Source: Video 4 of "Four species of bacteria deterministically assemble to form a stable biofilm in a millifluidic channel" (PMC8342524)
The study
The authors grow four bacterial species together (Bacillus thuringiensis, Bt; Pseudomonas fluorescens, Pf; Kocuria varians, Kv; Rhodocyclus sp., Rh) in a 1 mm x 1 mm PDMS-glass channel under constant flow of medium (1 mL/h, 30 °C). They follow in real time how each species develops on the channel surface, alone and in combination.

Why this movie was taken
It is part of the analysis of local cell dynamics early in biofilm formation. All four species were injected, but only Bt is shown: it expresses the fluorescent reporter FAST from a constitutive promoter (green). Pf carries mCherry, which is not displayed; Kv and Rh are unlabelled and so not visible here. Single panel, focused on the bottom (glass) surface; the paper does not say whether this movie is epifluorescence or confocal. One frame every 10 min for 10 h, starting just after injection of the bacteria, played at 5 frames per second. Field of view about 253 x 230 µm; no clock or scale bar. Flow direction is not stated.

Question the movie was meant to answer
How are Bt cells distributed on the surface over the first hours in the presence of the other species, and do they stay in place or move between frames?

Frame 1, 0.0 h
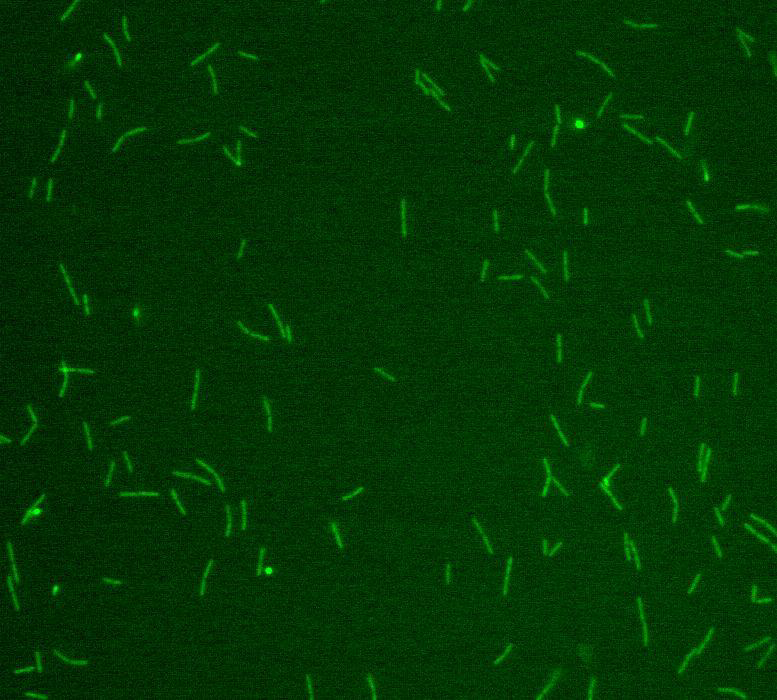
Bacillus thuringiensis (Bt) is settling on glass as one of four species injected together, and it has just made first contact. Bt is a rod that divides across its long axis, and its daughters often stay joined end to end. In Bacillus generally, cells can swim with flagella, attach reversibly, then commit to the surface by making matrix and chaining. Here, constant flow feeds the cells and carries off those that detach. FAST, made constitutively, lights up when it binds a small fluorogen, so the signal reports where Bt is, not whether it has switched to a biofilm state. Pf, Kv and Rh share the channel unseen, so apparently empty glass may be occupied. The movie asks whether Bt cells hold their places or keep exchanging with the liquid.

At this point, roughly a hundred or more Bt rods lie flat and scattered, more sparsely through the middle of the field, with no microcolonies. Many are about 8–14 µm long and some bend sharply midway, so they are probably pairs or short chains hinged at a division site. Their mixed orientations show no strong alignment by flow. The few compact, very bright spots may be rods tethered by one pole and seen end-on, though unusually bright cells or spores remain possible. Faint blurs are probably Bt above the focal plane. One frame cannot tell firm attachment from brief contact.

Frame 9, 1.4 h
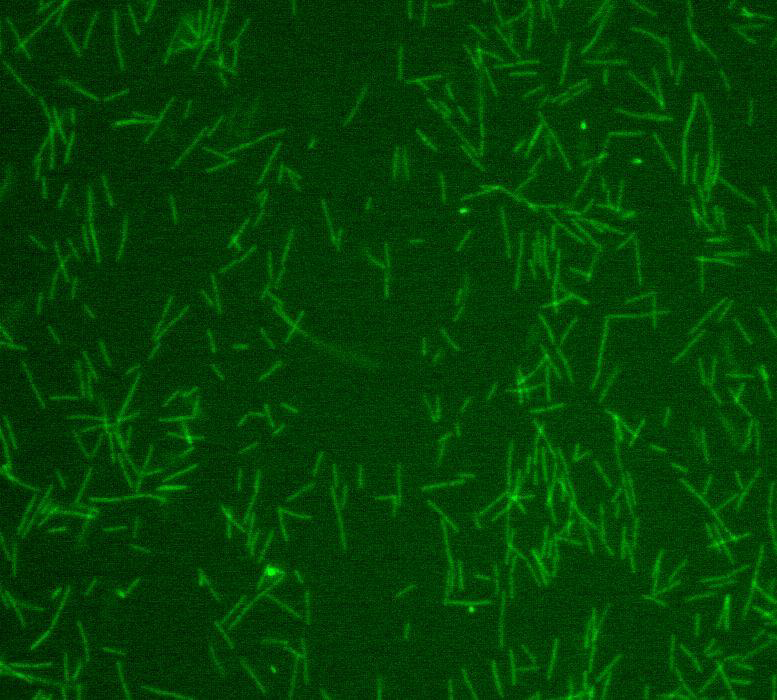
Bt has moved from settling to multiplying on the glass: rods are now roughly three to four times as numerous. Two doublings in 1.4 h would suffice, plausible for a fast-growing Bacillus at 30 °C. New rods appear mostly beside existing ones while the middle stays sparse, so local division probably contributes more than fresh deposition from the liquid, though arrivals cannot be excluded.

Chains on the right lengthen, kink and then break into shorter rods lying at angles, which supports the earlier reading of hinged pairs. Growth probably pushes against anchored points, making daughters swing apart.

Attachment is mixed. Some groups and one compact bright cell hold their places, whereas many individual rods shift, turn or vanish between frames. Near the middle, a chain looks held at one end while its free end blurs, sharpens and blurs again, as if lifting into the flow. Loose, crossing groups, including a radiating star, are forming, but not yet compact microcolonies.

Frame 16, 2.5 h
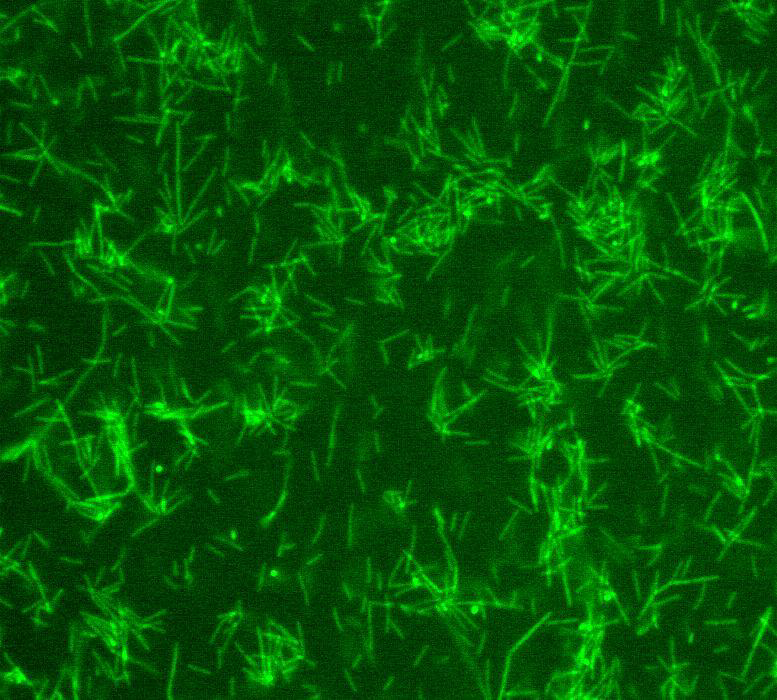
Bt is now gathering into asters: between 1.4 and 2.5 h its loose groups become radiating tufts, roughly 20–30 µm wide, whose rods converge on a shared centre. The authors' caption describes these as Bt binding to clusters of Kv about 2 h after seeding. Kv is unlabelled, so the spokes are visible here but their core is not. The study's Bt-only movie fits that reading, because at the same ages rods spread almost evenly without such tufts; in its four-species companion, Pf microcolonies lie mostly beside similar asters rather than at their centres. Binding therefore probably decides where tufts form, while division of retained cells helps thicken them. Brighter, hazier cores fit rods stacking above the glass; with a constitutive reporter, this need not mean higher expression per cell.

Below the left-hand star, a nearly straight strand thickens and bows into an arc, as if growth were buckling a bundle held at several points. A long strand joining it to a neighbouring tuft at 2.4 h is gone ten minutes later, so this link was weak.

Between tufts, short single rods still change places. One compact bright cell stays fixed while its neighbours come and go; it does not visibly grow, making a dormant cell or spore more plausible, although a pole-tethered rod shedding daughters could look similar.

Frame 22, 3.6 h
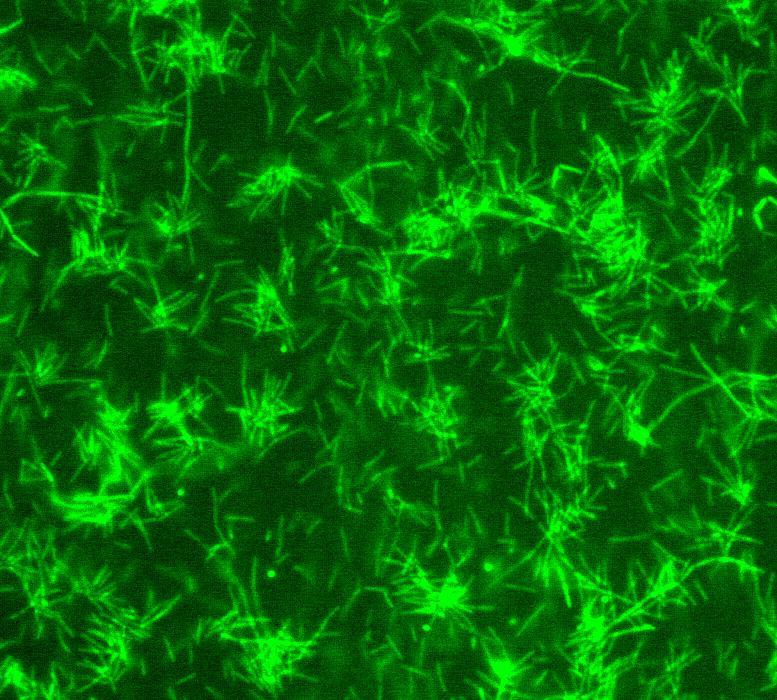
Bt is now running as two populations: anchored asters that thicken in place and a mobile pool of rods between them. Most asters founded by 2.5 h keep their positions while their cores fill in; a small V-shaped group near the centre becomes a radiating tuft by 2.9 h, and another at the lower centre packs into a dense core by 3.4 h. Fixed sites are what Kv clusters stuck to the glass would provide, and in the Bt-only movie no comparable lasting sites are seen. Whether the added rods are retained daughters or newly bound cells cannot be told at this interval. The short rods around the asters still rearrange between frames.

Chained cells also form longer bundles, with mixed fates. A strand linking a left-hand tuft to a hazy mass at the edge is present at 2.7–2.9 h but gone by 3.1 h, along with most of the mass, probably through breakage or flow. In contrast, a lower-right strand persists, extends and bows by 3.6 h, so the earlier view that links are weak applies only to some.

Bt covers roughly twice as much of the field at 3.6 h as at 2.5 h, and the rise is steady rather than a sudden jump, as growth plus recruitment would give. One compact bright cell still holds its place without visible growth.

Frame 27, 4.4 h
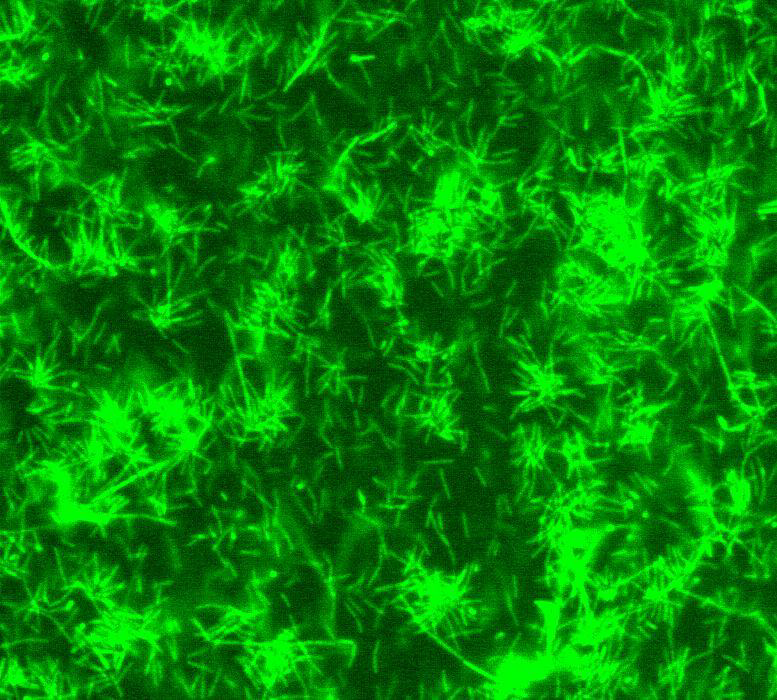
Bt is now knitting neighbouring asters into larger aggregates, and neither division nor binding of single rods accounts for it. At the lower right, a bright mass joins two groups between 3.7 and 3.9 h, while the tuft above it gains a dense core and strands running down to the mass. Ten minutes is too short for division to build this, so chains probably folded, were pulled together or were caught from the flow. Slower thickening of other asters still fits division and binding of single rods.

Links differ in how long they last: a strand joins two asters right of centre at 4.1–4.2 h, then is gone by 4.4 h while both asters stay, whereas one running from the lower-centre aster to the new mass appears at 4.2 h and is still there at 4.4 h. The long bowed strand at the lower right changes shape and bristles with short rods by 4.4 h, suggesting local division or capture along it. On the left, the bowl-shaped group fills into a broad mass.

Between aggregates, single rods keep rearranging, so the mobile pool persists. Matrix may hold the masses together, but it is unlabelled here.

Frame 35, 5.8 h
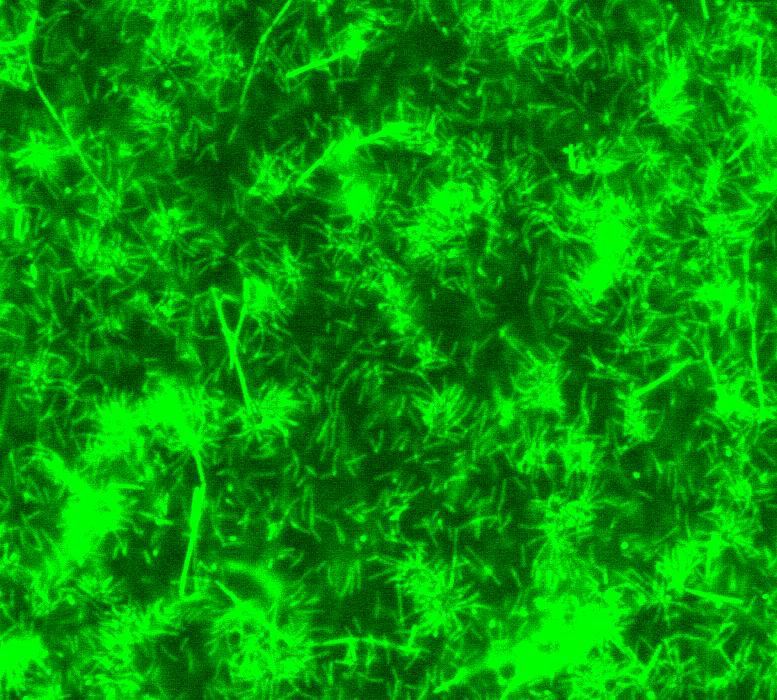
Bt is now filling the glass between its asters while reworking the chains that link them. Rods crowd areas that were sparse at 4.4 h, including the middle, probably through division plus shedding from chains and tufts, but the total stops climbing after about 5.4 h. The rods still rearrange between frames, so higher density has not meant firm attachment.

The left-hand bundle shows how a link fails: it bows by 5.1 h and has parted by 5.3 h, leaving a stub on the lower mass. Growth compression, flow drag or weakened end-to-end joints could each explain this. By 5.4 h another bundle projects from the upper tuft, with a thick segment suggesting chains lying side by side or folded back. Nearby, a hazy aggregate appears by 4.7 h and keeps changing shape, so it is probably caught and only loosely held.

Accumulation is uneven: the arched bundle near the upper centre gains a dense core by 4.9 h and keeps it, whereas the star-shaped tuft at the lower centre looks less compact, perhaps losing or spreading cells. Anchored positions therefore outlast the cell arrangements within them, as expected if an unlabelled core, rather than any particular Bt cell, marks the site.

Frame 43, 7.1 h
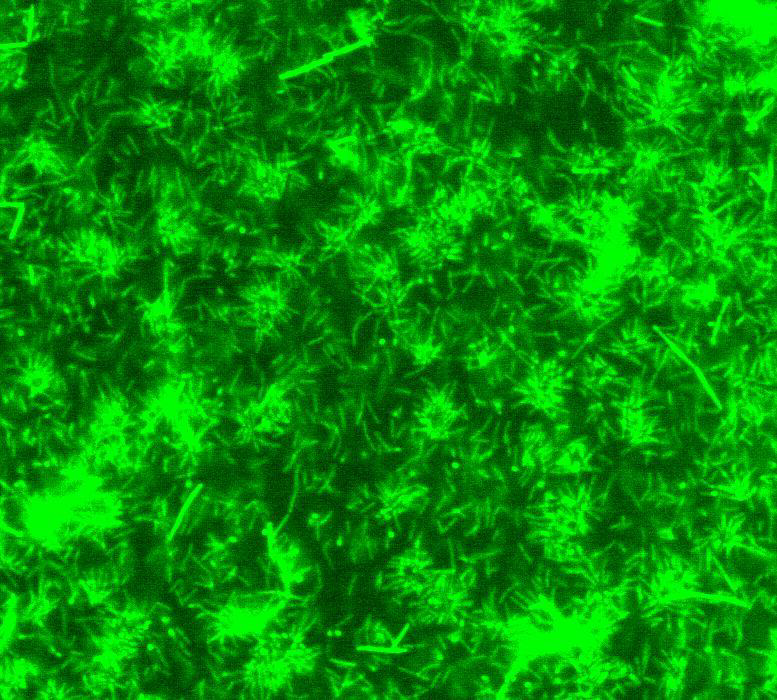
Bt passes its peak on this surface at about 6 h and starts to decline. By 7.1 h the loose rods have thinned only slightly, by about 5%, but the brightest, densest material has shrunk by roughly a third. The early doubling rate would have multiplied the cells severalfold if every daughter had stayed, so detachment into the flow is the likeliest outlet. Bt signal in the Bt-only movie also stays almost flat at these ages, so a stall need not depend on neighbours; slower division or competition could still add to the decline here.

Loss reaches dense clusters. The arched aggregate near the upper centre, whose core had seemed lasting, swells by 6.3 h, opens out by 6.9 h and is largely gone by 7.1 h, leaving scattered rods and small tufts. The large left and lower-right masses hold their places, and a new mass fills the upper-right corner by 6.3 h and stays, too suddenly for division alone.

Bundles fail piecemeal: the strand below the left-hand tuft loses its thin part by 5.9 h, yet its stiff thick segment stays to 7.1 h, so attachment probably varies along one bundle. The hazy aggregate nearby keeps bending around the same site, suggesting a tether. At the right, a straight bundle about 30 µm long appears between 6.9 and 7.1 h, too fast for division and more consistent with capture or laying down of a chain.

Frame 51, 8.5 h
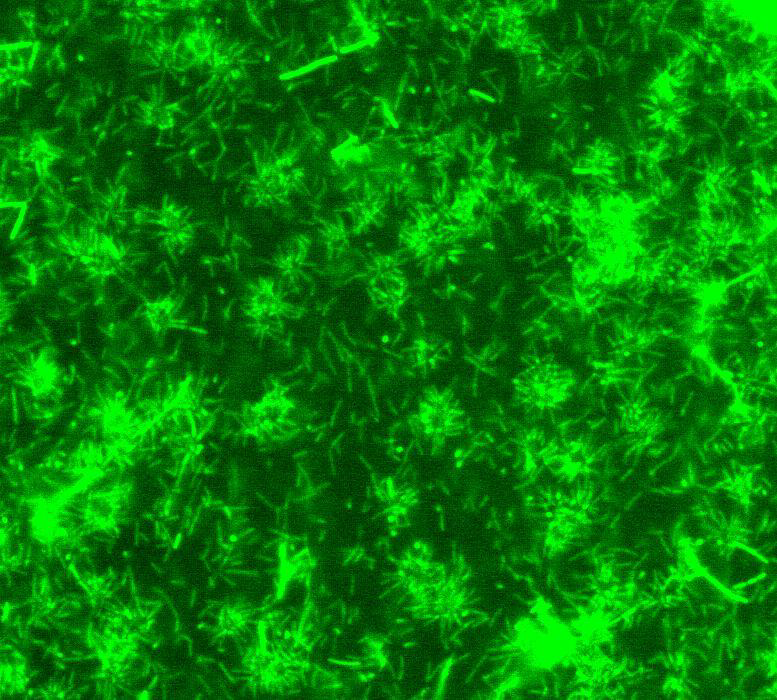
Bt keeps losing cells from the open glass, faster than before, while most asters keep their sites. Between 7.1 and 8.5 h, rods between asters thin by about a fifth, especially through the middle, and those remaining are somewhat dimmer, so part of the fading may be less reporter signal per cell or focus. In the Bt-only movie the signal does not fall at these ages, whereas in a four-species companion Pf expands strongly. Competition is therefore a plausible contributor to the loss, alongside detachment into the flow, but neither is measured here.

Several asters now open into rings, with rods pointing outward round a dim core a few micrometres wide. The core is probably the unlabelled Kv cluster, which in the Kv-only movie grows as compact packets that stay where they landed; loss or dimming of the innermost Bt could look similar.

Chains keep exchanging and reconnecting. The straight right-hand bundle seen at 7.1 h is gone by 7.3 h, so its contact was brief. Nearby, a thin strand joins two groups at 8.0 h and thickens by 8.3–8.5 h, too quickly for division alone, favouring capture or bundling. In contrast, the long upper bundle holds its place throughout, although a gap opens in it by 7.6 h. The stiff segment beside the left mass persists until 8.3 h, then disperses into looser rods.

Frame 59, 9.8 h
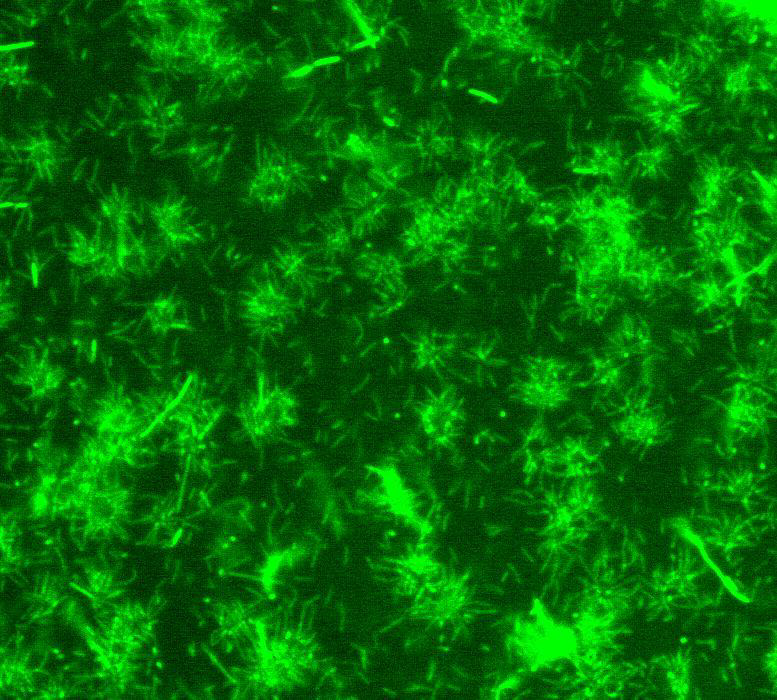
Bt keeps its aster sites but keeps losing cells from the open glass and from some dense cores, so retention looks local rather than surface-wide. Single rods thin by about another fifth and also dim, and the left-hand mass, whose position had seemed secure, loses its dense lower core gradually from 8.5 to 9.8 h. What remains is a looser network of asters, with rods radiating round dim, rounded centres that are probably Kv. Cell release or spreading probably drives the loss; dimming or lower cell height could contribute. A straight bundle at its upper end survives, and the lower-right mass stays compact.

Chains still turn over abruptly. The right-hand link that had thickened by 8.5 h thins and bows sideways by 8.8 h, bends further while one end stays put, and is gone by 9.8 h, as if it remained tethered before releasing. The V-shaped chain at the lower right loses one arm by 9.0 h and keeps the other. Conversely, a dense aggregate appears near the lower centre between 9.3 and 9.5 h, where a small aster already stood. One frame interval is too short for division, so Bt probably also recolonises by catching detached clumps, here on an occupied site.

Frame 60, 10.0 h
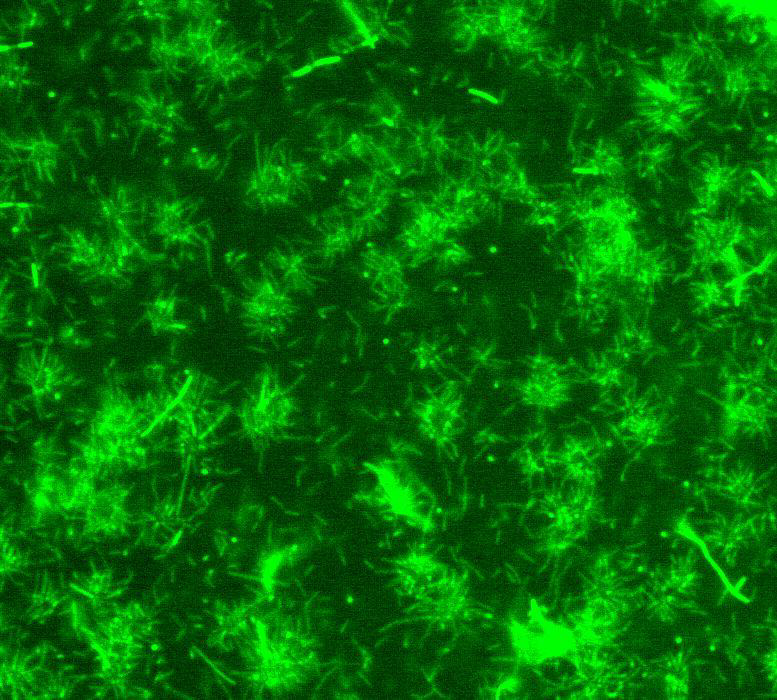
Bt ends the movie with the same split: anchored asters that hold their sites and a loose fraction that still exchanges. Over these last ten minutes most asters, the lower-right mass and the left-hand network with its straight bundle stay put, while many short rods between them shift, appear or vanish.

The aggregate that arrived near the lower centre is still there, now with a clearer fringe of rods, so its capture has lasted at least briefly; matrix or entangled chains may hold it. Losses are small: the short link near the top bundles thins to a faint line, a blurred strand right of the left-hand network, probably above the glass, is gone, and the compact upper-right core dims as its surrounding rods become more distinct, through loosening or a slight focus change.

Over ten hours, Bt therefore settles into patches that persist as places while their cells and links turn over. The Bt-only movie forms no such fixed asters over the same hours, and the authors place Kv clusters at the aster centres, so a neighbour probably sets the sites. Whether neighbours also cause the losses is less certain, because Bt alone can detach massively in the study's longer recording.

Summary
Bt colonises the glass through division, chaining, binding at fixed sites and continual exchange with the flowing liquid. Scattered rods and probable short chains (0 h) multiply about three- to fourfold by 1.4 h and gather into radiating asters by 2.5 h. The authors describe these as Bt bound around Kv clusters, which are unlabelled here; the Bt-only movie forms no such asters at the same ages. From 3.7 h, asters also join into larger masses within ten-minute intervals, too fast for division, so chains were probably captured or folded together. Rods fill the open glass, and Bt levels off from about 5.4 h, peaks near 6 h, then declines: rods between asters thin by about a fifth from 7.1 to 8.5 h and by another fifth to 9.8 h. Some dense clusters also fail: the upper-centre arch is largely gone by 7.1 h, and the left-hand mass loses its core after 8.5 h. New clumps still arrive, in the upper-right corner by 6.3 h and near the lower centre at 9.3–9.5 h. Most aster sites founded by 2.5 h persist to 10 h, while their cells and links turn over, and several show a dim round core that is probably Kv.

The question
Distribution is clear: Bt goes from scattered rods (0 h) to asters (2.5 h), then to asters and masses within a crowded field of rods (5.8 h), and ends as separate patches with sparser gaps (8.5–10.0 h). Bt both stays and moves. The map of dense sites at 10.0 h still strongly matches that at 2.5 h, whereas in the Bt-only movie such maps barely match even an hour apart; rods between asters rearrange between consecutive frames, and bundles appear or vanish within 10–20 minutes. At this interval, individual cells cannot be followed, so swimming, sliding, detachment and replacement look alike. The comparison supports neighbours, probably Kv, fixing where Bt stays. It says less about the decline: Bt alone does not decline over these hours while Pf expands in a four-species companion movie, which fits competition but does not show it, and display scales differ between movies.

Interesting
Asters may be held by their core rather than by Bt itself. Rods point outward round a dim centre, and one small aster near the centre has a similar width at 2.5, 8.5 and 10.0 h, as if binding and division were balanced by shedding. I am fairly sure of the persistence, and less sure of the balance. Labelled Kv with photoconvertible Bt, imaged as z-stacks, would show who binds and for how long. The partnership may not be friendly: a close relative, B. cereus, inhibits K. varians at short range through thiocillin [PMC8650569]; whether this Bt strain does so is unknown here.

Thick bundles behave as stiff units, outshining single rods. The upper bundle has a gap by 7.6 h and persists in separated pieces at 10.0 h. They may be chains joined side by side; I am moderately sure. Membrane staining, high-resolution z-stacks and mutants defective in daughter separation or matrix would test this, including whether bundles seed captured clumps.

Compact bright spots recur from the first frame and also appear at injection in the Bt-only movie, so they do not need the other species. They could be spores, rounded damaged cells or rods seen end-on. Confidence is low. Phase contrast, a sporulation reporter, viability dye and z-stacks would separate these.

